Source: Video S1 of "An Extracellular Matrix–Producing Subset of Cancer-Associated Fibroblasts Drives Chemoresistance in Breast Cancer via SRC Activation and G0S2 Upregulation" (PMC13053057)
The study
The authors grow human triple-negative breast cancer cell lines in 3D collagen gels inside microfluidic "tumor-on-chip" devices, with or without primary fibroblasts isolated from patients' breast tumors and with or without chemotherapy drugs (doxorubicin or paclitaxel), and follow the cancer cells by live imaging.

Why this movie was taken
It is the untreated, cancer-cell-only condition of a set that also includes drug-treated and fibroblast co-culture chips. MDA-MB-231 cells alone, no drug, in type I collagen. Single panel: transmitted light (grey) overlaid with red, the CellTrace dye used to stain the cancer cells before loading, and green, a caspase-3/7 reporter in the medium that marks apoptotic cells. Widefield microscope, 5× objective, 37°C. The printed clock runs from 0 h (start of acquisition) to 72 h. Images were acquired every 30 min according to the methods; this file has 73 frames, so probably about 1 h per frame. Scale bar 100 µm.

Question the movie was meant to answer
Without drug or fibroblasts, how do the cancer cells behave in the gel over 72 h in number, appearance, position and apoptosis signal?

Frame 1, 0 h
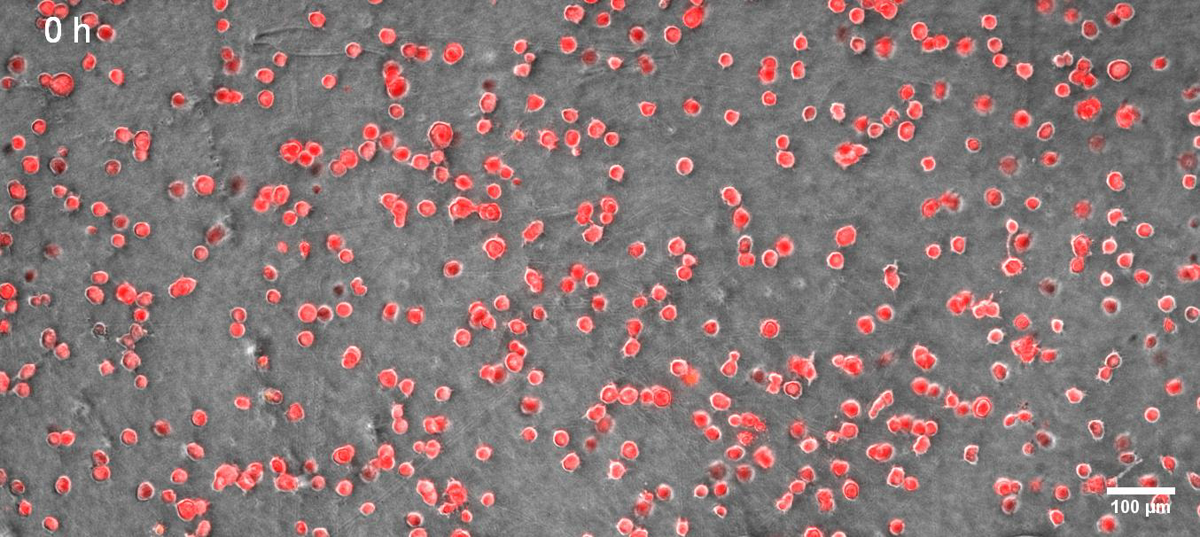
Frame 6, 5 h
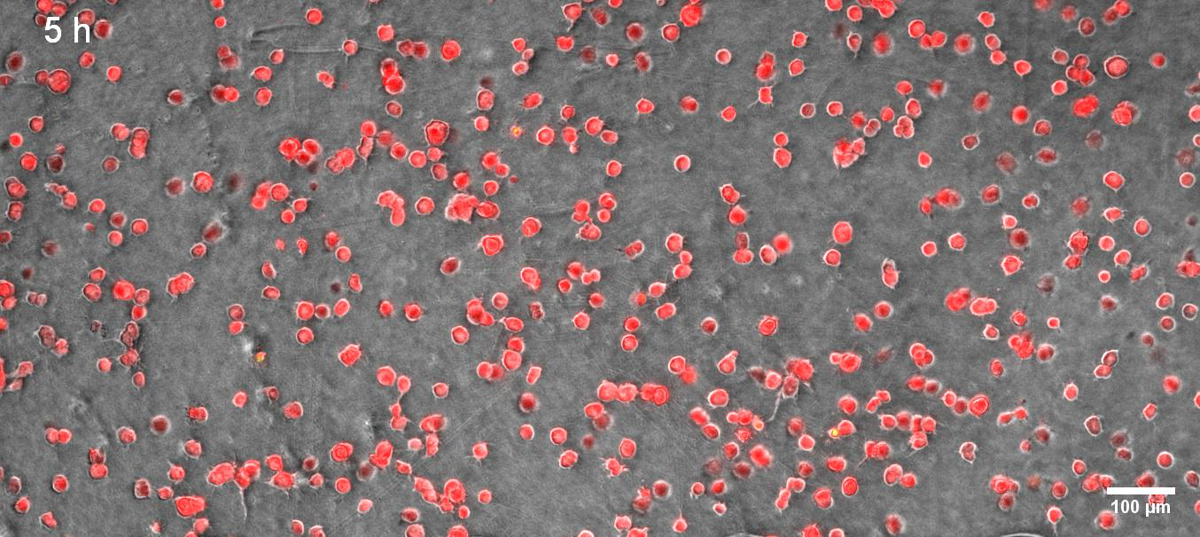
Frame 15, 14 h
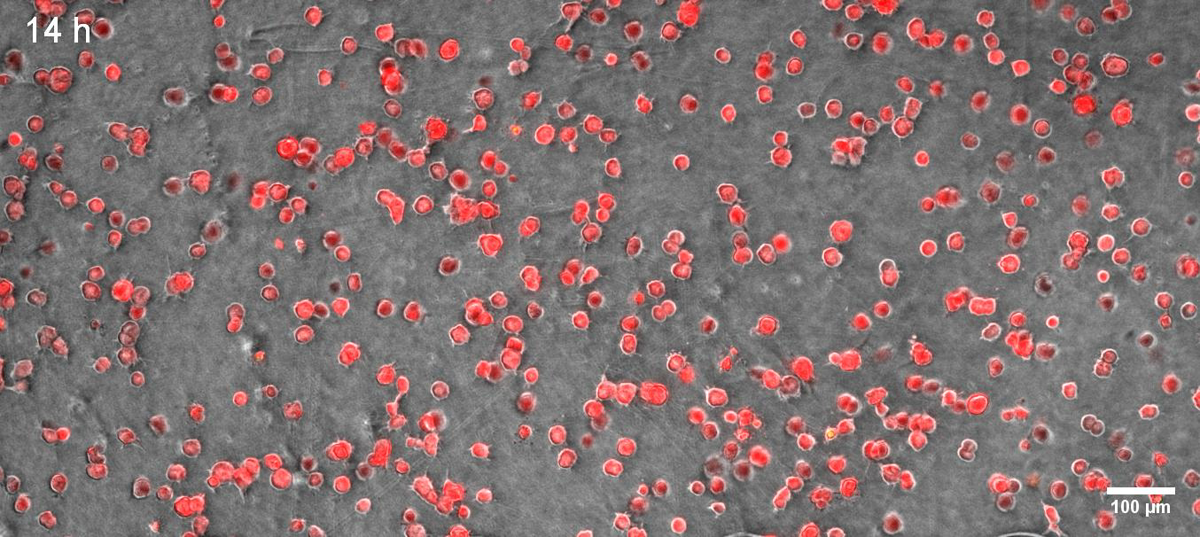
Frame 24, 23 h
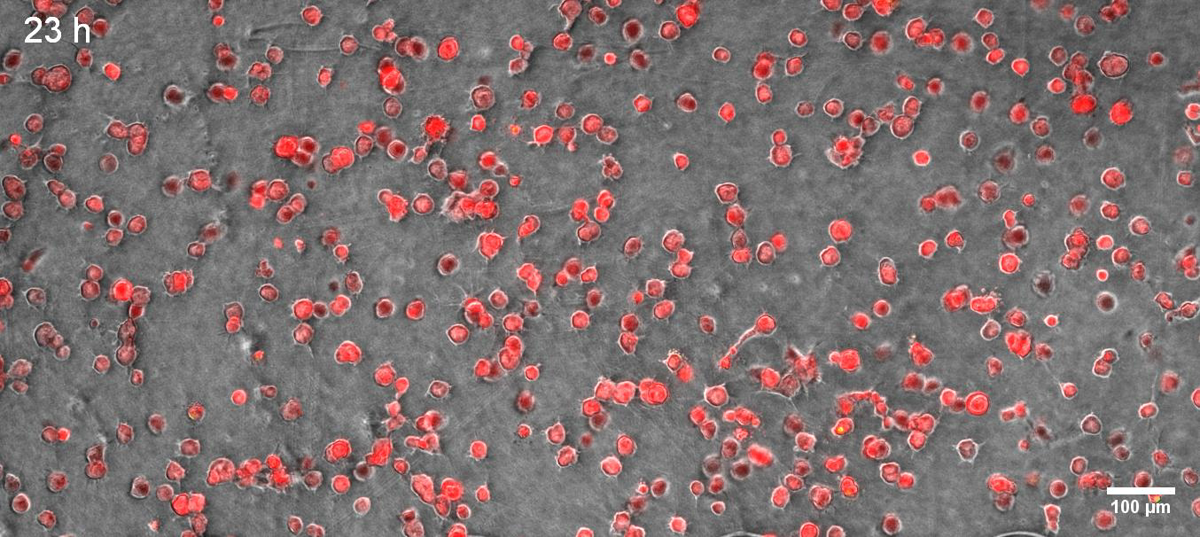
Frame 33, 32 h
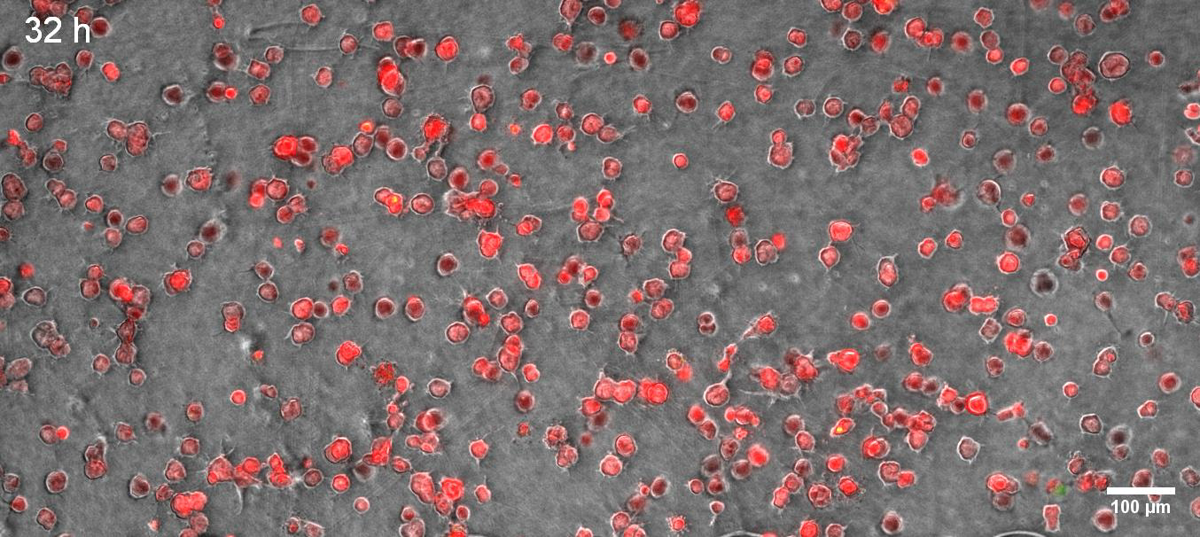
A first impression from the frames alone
Repeated lobing into two or three parts followed by re-merging, with no rise in number. Frames: per the notes, over a dozen of about 40 followed cells furrowed or became lobed for one to a few hours and then were one body again; none clearly separated. Established: MDA-MB-231 divides rapidly in culture and can divide in collagen. Inference: cytokinesis begins and regresses, possibly because the gel resists elongation or because dye or light stress interferes. Three-lobed forms suggest multipolar division. If true, an untreated control is building polyploid cells, which would change how drug responses are compared.

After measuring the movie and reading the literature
Cancer cells pinch in two, then become one
In an untreated tumour-on-chip, some cancer cells round up, pinch into two or three lobes as if dividing, and within one to a few hours look like a single cell again, while the number of visible bodies does not grow.

Whether these cells end with one nucleus, two nuclei or two membranes cannot be seen: there is no nuclear or membrane label. What can be seen is a shape sequence and its end point.

Untreated MDA-MB-231 cells in this chip look static and hardly increase, and the paper reads that as slow proliferation. Hour by hour, some cells round into a smooth bright sphere, constrict across the middle with blebs at both ends, and soon are one round body again (c22, c24, c25, c51, c56). By eye, unblinded, 20 of about 45 resolvable bodies did something of this kind in 40 h, 8 of them preceded by a clear sphere. Bodies meanwhile went from 392 to 363.

My first measurement of the outcome was circular, because its detector demanded a return to round. Repeated with events chosen only from the preceding frames, 9 clear dumbbells were found among 22 raw hits in 2,671 cell-hours. None of the 9 separated in the following 2-10 h; area stayed at 0.89-1.09 and aspect ratio at 1.09-1.26. The rate, one per 300 cell-hours, is a third of the by-eye rate, so "nearly half of cells" is not secure.

The sequence is that of mitosis. Untreated co-culture gave about 8 clear events in 2,133 cell-hours, none separating, with three further cells that may have divided; doxorubicin gave 1 in 2,289. Raw hit numbers were equal (22, 20, 22), so this contrast rests on sorting by eye.

After the furrow, stacked daughters are unlikely: random pairs would have median aspect ratio 1.86. Regression to a binucleate cell (about 55%) and re-compaction of two daughters in one gel pocket (about 37%) both fit. Smooth outlines favour the first; c45, with two bright spheres twenty hours after its first furrow, and the partition in c8 favour the second.

The cause is untested. The line divides in collagen in published work, so gel alone is weak; dye and repeated light are shared by all chips. MDA-MB-436 did not decide it.

The paper prints the flat count and 15-day doubling, but the passages and figures read (Figs 2, 4, 6, S2, S3) do not mention the re-merging. The nearest known result is re-fusion after multi-daughter division in confined HeLa. New here is the cell line, the soft gel and its place in an untreated control. A nuclear marker with stained/unstained and imaged/unimaged chips would decide it.

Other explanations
1. Completed division, daughters re-compacted in one collagen pocket, unresolved at 5x: about 37%. For: c45, c8, c26, c64; published live count rises slightly. Against: c24, c58, c63 keep a smooth outline without visible partition for tens of hours.

2. Daughters stacked along the optical axis: under 5%. Needs a 90-degree turn within about an hour in 9 of 9; area and aspect ratio disagree.

3. Blebbing or shape change without mitosis: about 8% for clear dumbbells. It explains most of the other 13 of 22 raw S1 hits, which are protrusions, blurred cells or slow elongation.

4. Pre-existing doublets: true for c2, c28, c43, c48, c59 (not counted); possible for S1 hit 2 and some three-lobed forms.

5. Drift, focus or splice: excluded.

6. Cause, if division fails: CellTrace Yellow 5 uM with light every 30 min, untested as all cancer cells are stained and imaged; gel at 2.3 mg/mL, weak alone since MDA-MB-231 mitosis has been studied at 1-5 mg/mL.

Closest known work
Nearest: PMC3382600 (opened, passages). HeLa flattened between stiff surfaces (130 kPa-1 MPa) divide into three to five daughters, some of which re-fuse. Same: multi-lobed division and re-fusion. Left as new: the sequence in MDA-MB-231, round, in a soft collagen chip, in an untreated drug-assay control, and mainly two-lobed.

PMC4872764 (opened, passages): MDA-MB-231 and HT1080 "can divide normally in the elongated mode" in collagen; opposite outcome, mostly elongated cells.

PMC7887597 (opened, passages): MDA-MB-231 push collagen to elongate in mitosis, needed to complete division; no failure passage in what was read.

PMC11741518 (opened, passages): related chip, BT474, 2.3 mg/mL collagen, division scored as an event; no failure passage in what was read.

Abstracts only: PMC11269155, PMC9581214 (routes to polyploid giant cancer cells), PMC6721694 (heat-stressed cells).

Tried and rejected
- First detector: required return to round, so its 12 of 12 was selected; replaced by a check. Its raw rates (1.03, 1.67, 1.29 per 100 cell-hours in S1, S3, S2) did not differ in the expected direction; raw hits of the second detector (22, 20, 22) do not differ either. The doxorubicin contrast exists only after sorting hits by eye.
- Dye dilution: falls alike in event and non-event cells.
- Body count: touching bodies merge and red fades; trend only.
- Second-mitosis test: mixed; c45 favours two bodies, c7 and c29 one.
- Some cells round brightly without a visible furrow (c14 f9-10, c17 f10-12, c54 f18-20): axial furrow, missed frame or exit without division, unresolved.
- MDA-MB-436 as same-dye control: undecided.

